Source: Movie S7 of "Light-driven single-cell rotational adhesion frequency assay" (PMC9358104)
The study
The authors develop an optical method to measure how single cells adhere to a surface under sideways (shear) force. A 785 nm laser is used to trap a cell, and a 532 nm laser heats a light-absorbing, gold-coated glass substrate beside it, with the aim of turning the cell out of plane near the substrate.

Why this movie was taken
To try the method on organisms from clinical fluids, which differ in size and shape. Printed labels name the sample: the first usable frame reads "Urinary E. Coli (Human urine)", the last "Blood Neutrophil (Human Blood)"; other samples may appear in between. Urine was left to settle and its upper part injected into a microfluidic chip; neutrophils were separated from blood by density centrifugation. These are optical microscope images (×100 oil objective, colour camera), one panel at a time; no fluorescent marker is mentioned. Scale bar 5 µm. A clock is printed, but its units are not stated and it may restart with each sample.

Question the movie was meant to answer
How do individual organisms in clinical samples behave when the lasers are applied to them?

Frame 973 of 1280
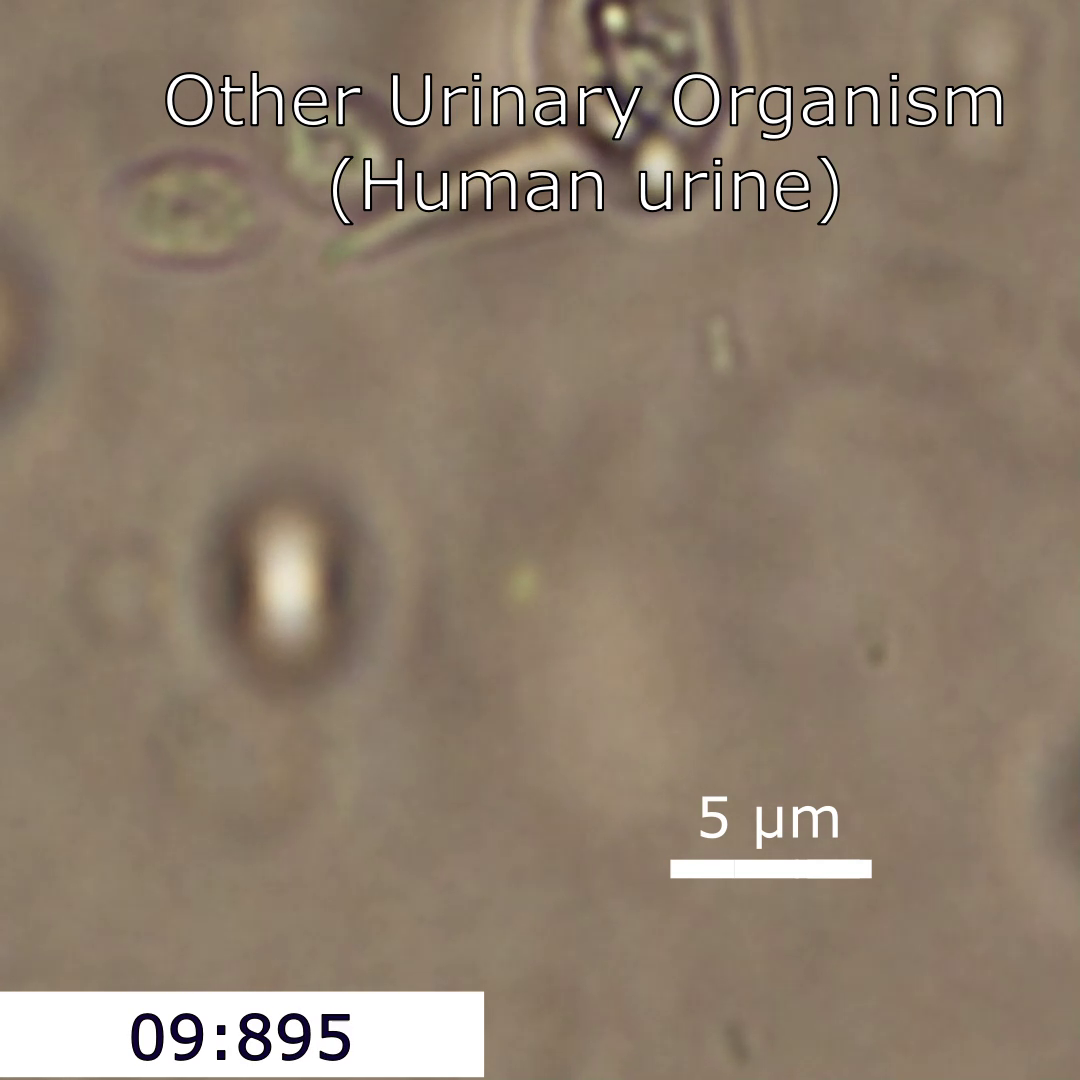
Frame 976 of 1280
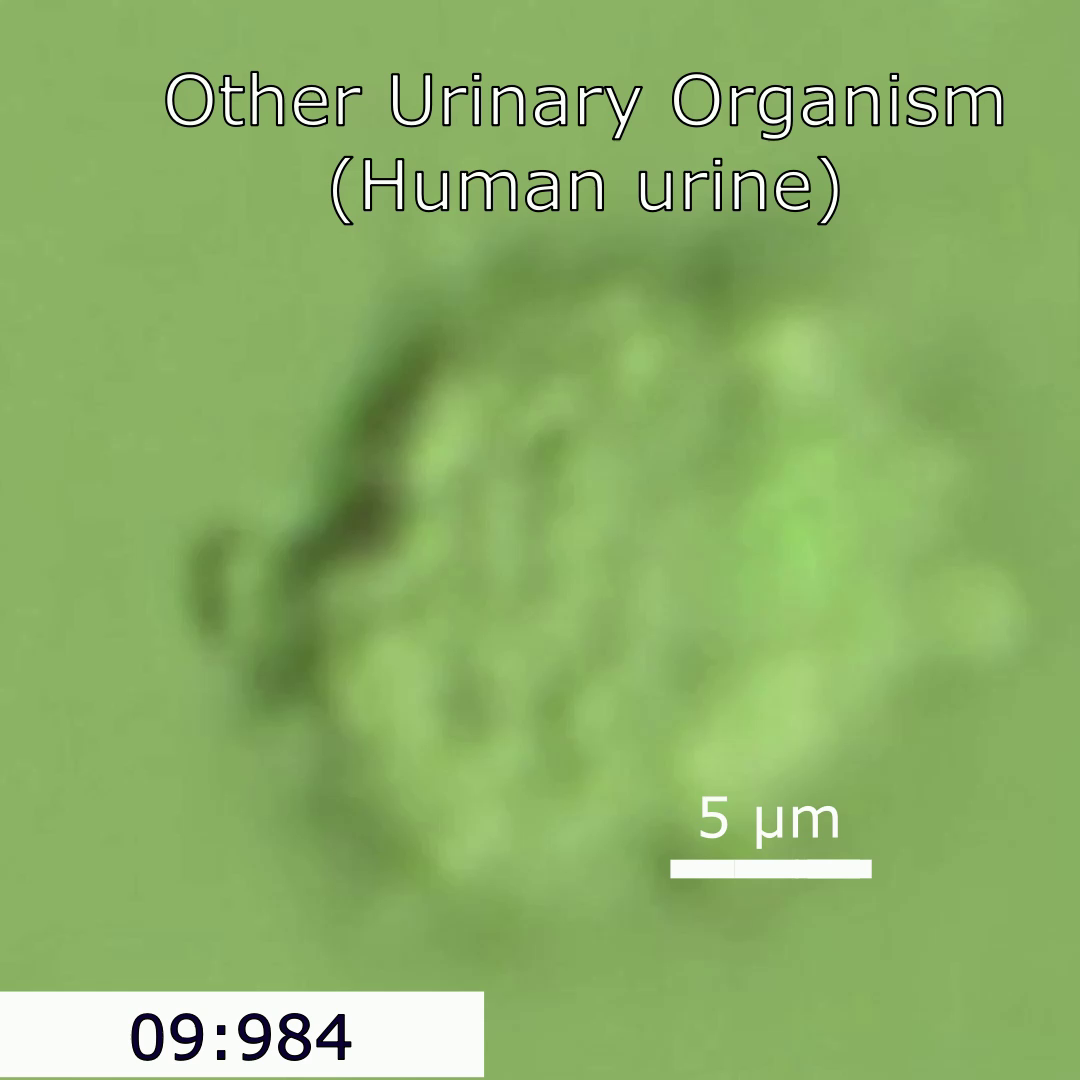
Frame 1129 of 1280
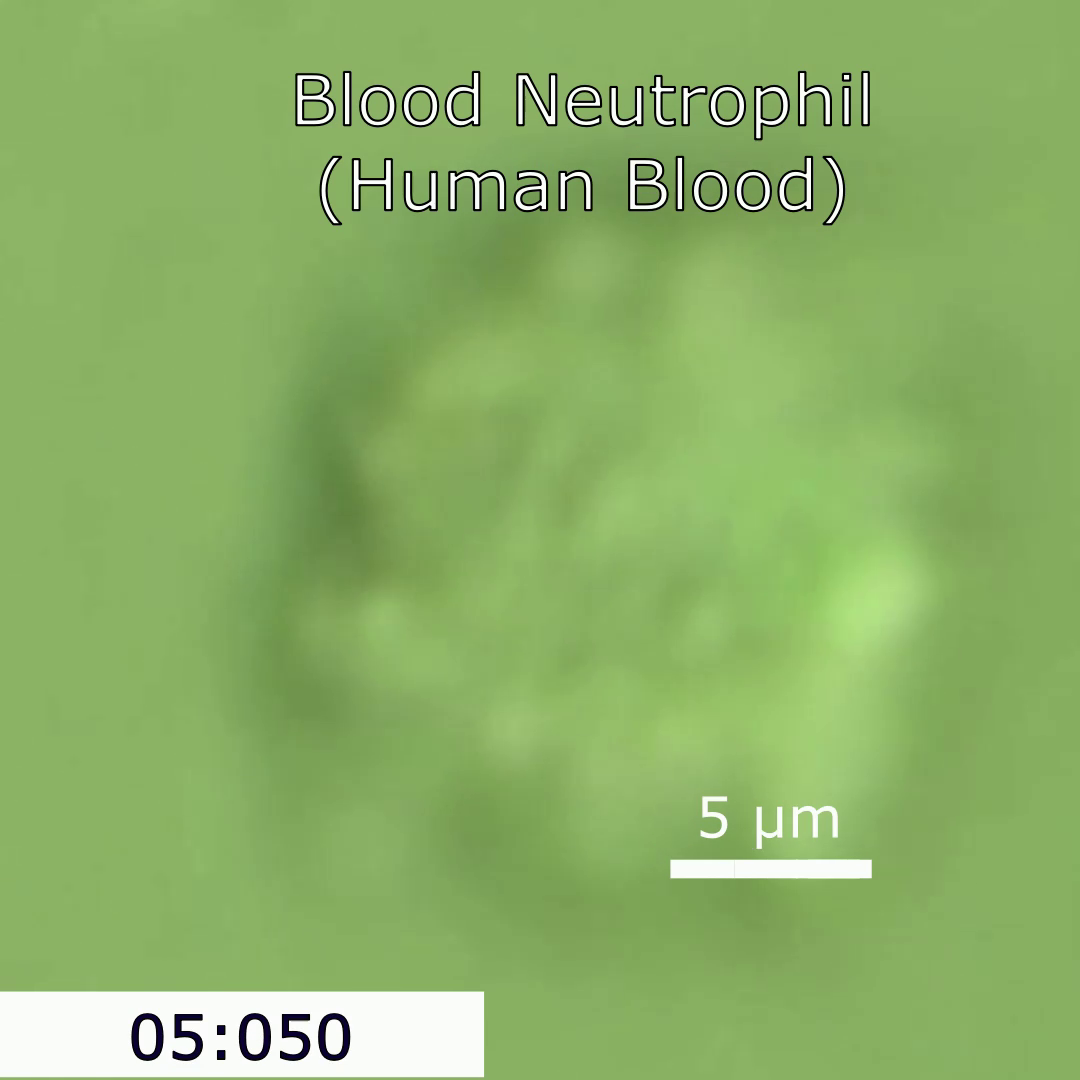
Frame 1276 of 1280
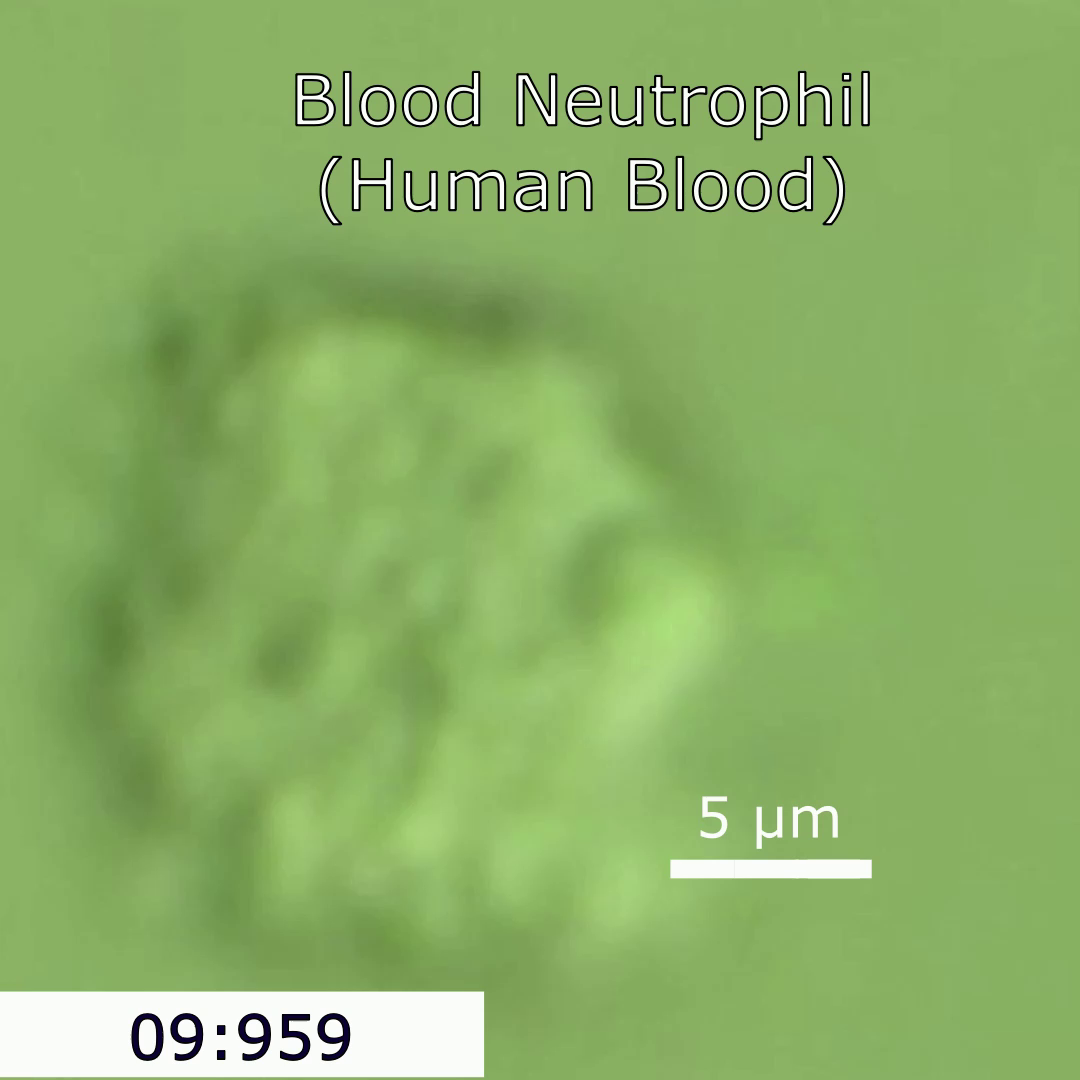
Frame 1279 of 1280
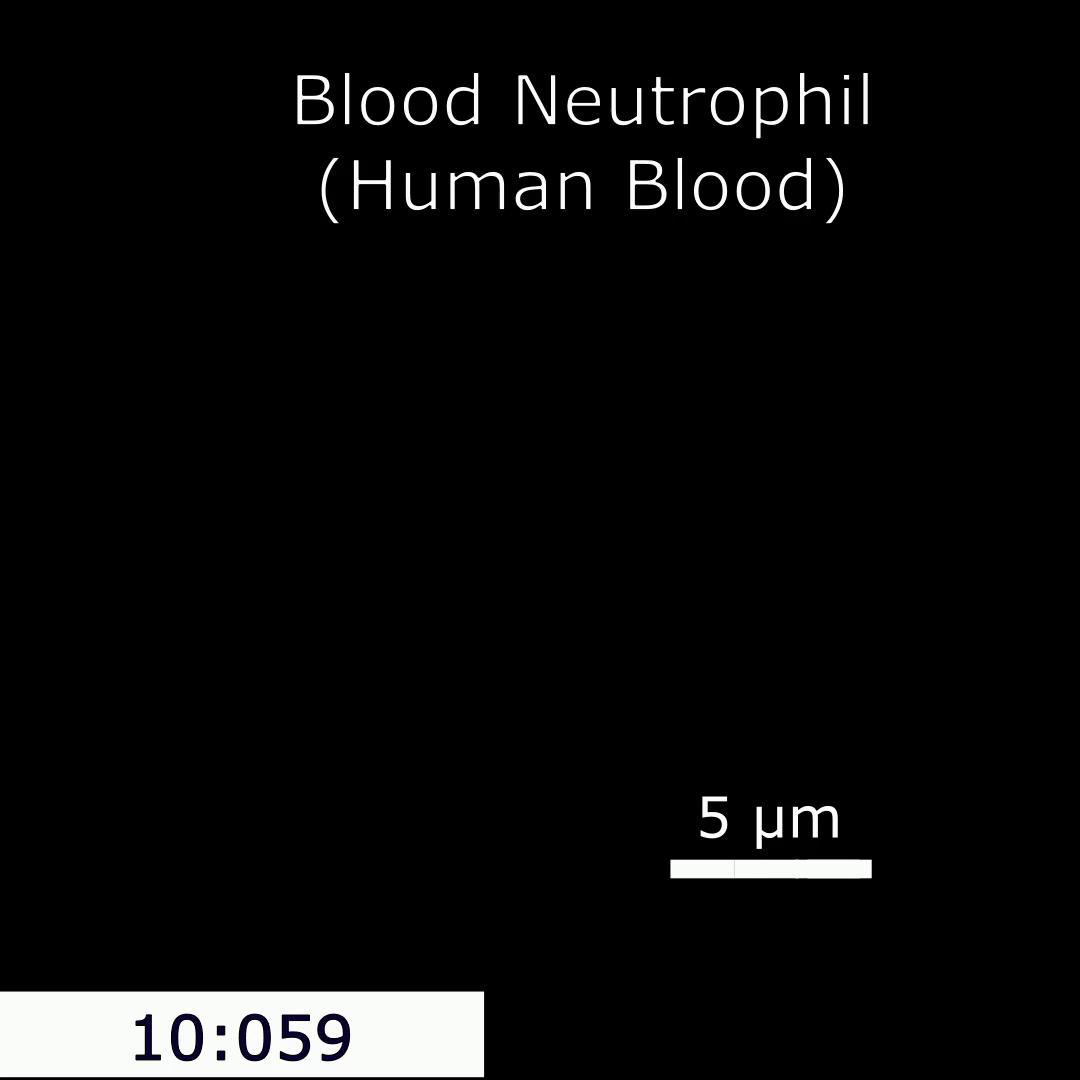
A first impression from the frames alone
The neutrophil's lobe stays at the laser spot while the cell body moves away, as if the beam pulled it out. Seen: by frame 1210 the rim facing the spot is drawn into a wedge pointing outward. By 1244 the body has shifted away, and a smooth rounded lobe joined to it by a narrower base lies over the spot. At 1276 a faint patch of light remains at about that place, separate from the cell, and the lobe is gone. Earlier notes treated this as a bleb or pseudopod carried round by rolling. A further possibility is a membrane protrusion held by the optical trap and released as the body left. Established: optical traps can draw membrane tethers from leukocytes, usually through attached beads. Inference: wedge, then necked lobe, then loss is the order expected of pulling and release. A spontaneous bleb swept past by rolling, or laser light making an ordinary projection look larger, could look similar.

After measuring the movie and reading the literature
Neutrophil's lobe rides with the cell
In one filmed white blood cell, a rounded bump sits over a laser spot for under a second, but it moves in step with the cell and leaves the spot when the cell jumps sideways, so the film does not show membrane pulled out and released by the beam.

What cannot be tested comes first. This is one lobe on one neutrophil, with no laser-off control, no label and no depth information. I can say how the lobe moved, not what made it. The two other movies opened show walled yeast and cannot test it.

The protrusion is real. It is a wedge on the right rim at 1204-1219 and a rounded lobe on a narrower base at 1231-1252. It is brighter than background in red as well as green, whereas the bare laser spot at 1276 is brighter only in green. The spot stays near x 800, y 560 throughout.

The claim that the lobe stays at the spot while the body leaves did not hold in this one event. At first the wedge tip lies about 2.7 µm outside the spot. The lobe centre is near the spot only at 1231-1252, and there its sideways steps already follow the body's (r = 0.94-0.98, seven steps). Over all 22 steps r is 0.91-0.97 for three template sizes. In the jump from 1252 to 1261 the body moves right about 170 px and the lobe 116-152 px, its tip 162. The lobe ends about 4 µm from the spot, beyond beam waists of 600-1000 nm, still attached. It fades there by 1273. Frame 1276 shows only the bare spot after the cell moved left. The first reader's refutation test, that the lobe moves with the cell, is largely met.

Some measurements go the other way. At 1231-1252 the lobe moved about half as much as the body, and over 1204-1228 it drifted 44-60 px inward while the body patch had almost no net motion. The right rim also retreated more than the tip by 1237. Turning, growth, a flexible neck or weak restraint by the beams could each do this.

Protrusions are not confined to the spot: by eye, three others lie about 5 µm or more from it. I did not obtain an automatic count. The paper says neutrophils are irregular, and Figure 5a prints one with a small protrusion, without comment.

The nearest paper opened, on neutrophil tethers, uses trapped beads and describes strands about 200 nm thin. Blebs and leukocyte pseudopodia are well known. I put 75% on an ordinary protrusion carried by the cell across a fixed laser spot, 15% on weak restraint or enlargement, and 5% on pull and release. Nothing new is established, and interest is low.

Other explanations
1. Membrane pulled out by the trap and then released (first reader): about 5%. For: the body's right rim retreats while the lobe is near the spot. Against: tip first lies beyond the spot, the lobe moves in step with the body, it leaves with the body, no strand is left at the spot, and it is microns wide whereas tethers are about 200 nm.
2. Heat or trap weakly restrains or enlarges a cell-attached protrusion while it is over the spot: about 15%. For: halved lobe motion and larger, brighter lobe at 1240-1252. Against: the lobe sways with the body throughout and other protrusions occur elsewhere; turning and focus could give the same.
3. Laser light alone: about 1%. Against: red contrast of the lobe. It does explain the patch at 1276.
4. Attached debris or a small neighbouring cell: about 4%. The wedge is continuous with the rim at 1204-1219, but nothing labels it.

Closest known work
Nearest opened: PMC8230032, Biomechanics of Neutrophil Tethers (passages). Same: optical traps can draw membrane from neutrophils. Differs: a trapped coated bead is used and tethers are about 200 nm thin; here no bead, a lobe microns wide, and no shown pull.
PMC9337749, Blebs review (opened, passages): amoeboid cells make blebs and, in leukocytes, actin-driven pseudopodia; laser ablation of the cortex can induce blebs locally. Same: rounded or pseudopod-like protrusions. Differs: ablation is not trapping or mild heating, and no neutrophil rolling on a laser spot.
PMC9358104 (source, passages): irregular neutrophils; lobe not discussed.
PMC10189788 (opened, passages): the same group's rotation review; no neutrophil passage returned.
PMC3616121 (opened, passages): local fall in osmolarity starts bleb-like protrusions.
PMC10778383 and PMC3579816: not opened, abstract starts only.
Left as new: nothing established; only the untested possibility of weak restraint.

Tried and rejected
Segmentation by morphological opening failed (a check returned nothing; a check found no core in five frames, then crashed). Accumulated phase correlation mixes rolling and translation and was not used. Areas at 1225, 1228 and 1255 in a check include body and were dropped. Red values for the second lobe in a check may touch the scale-bar label. Tip values at 1174-1180 in a check are tracking failures. Template positions at 1267-1270 are weak because the lobe is very dim. Searches for optical pulling or heating of neutrophils returned mostly off-topic papers, so absence from print is weak evidence.

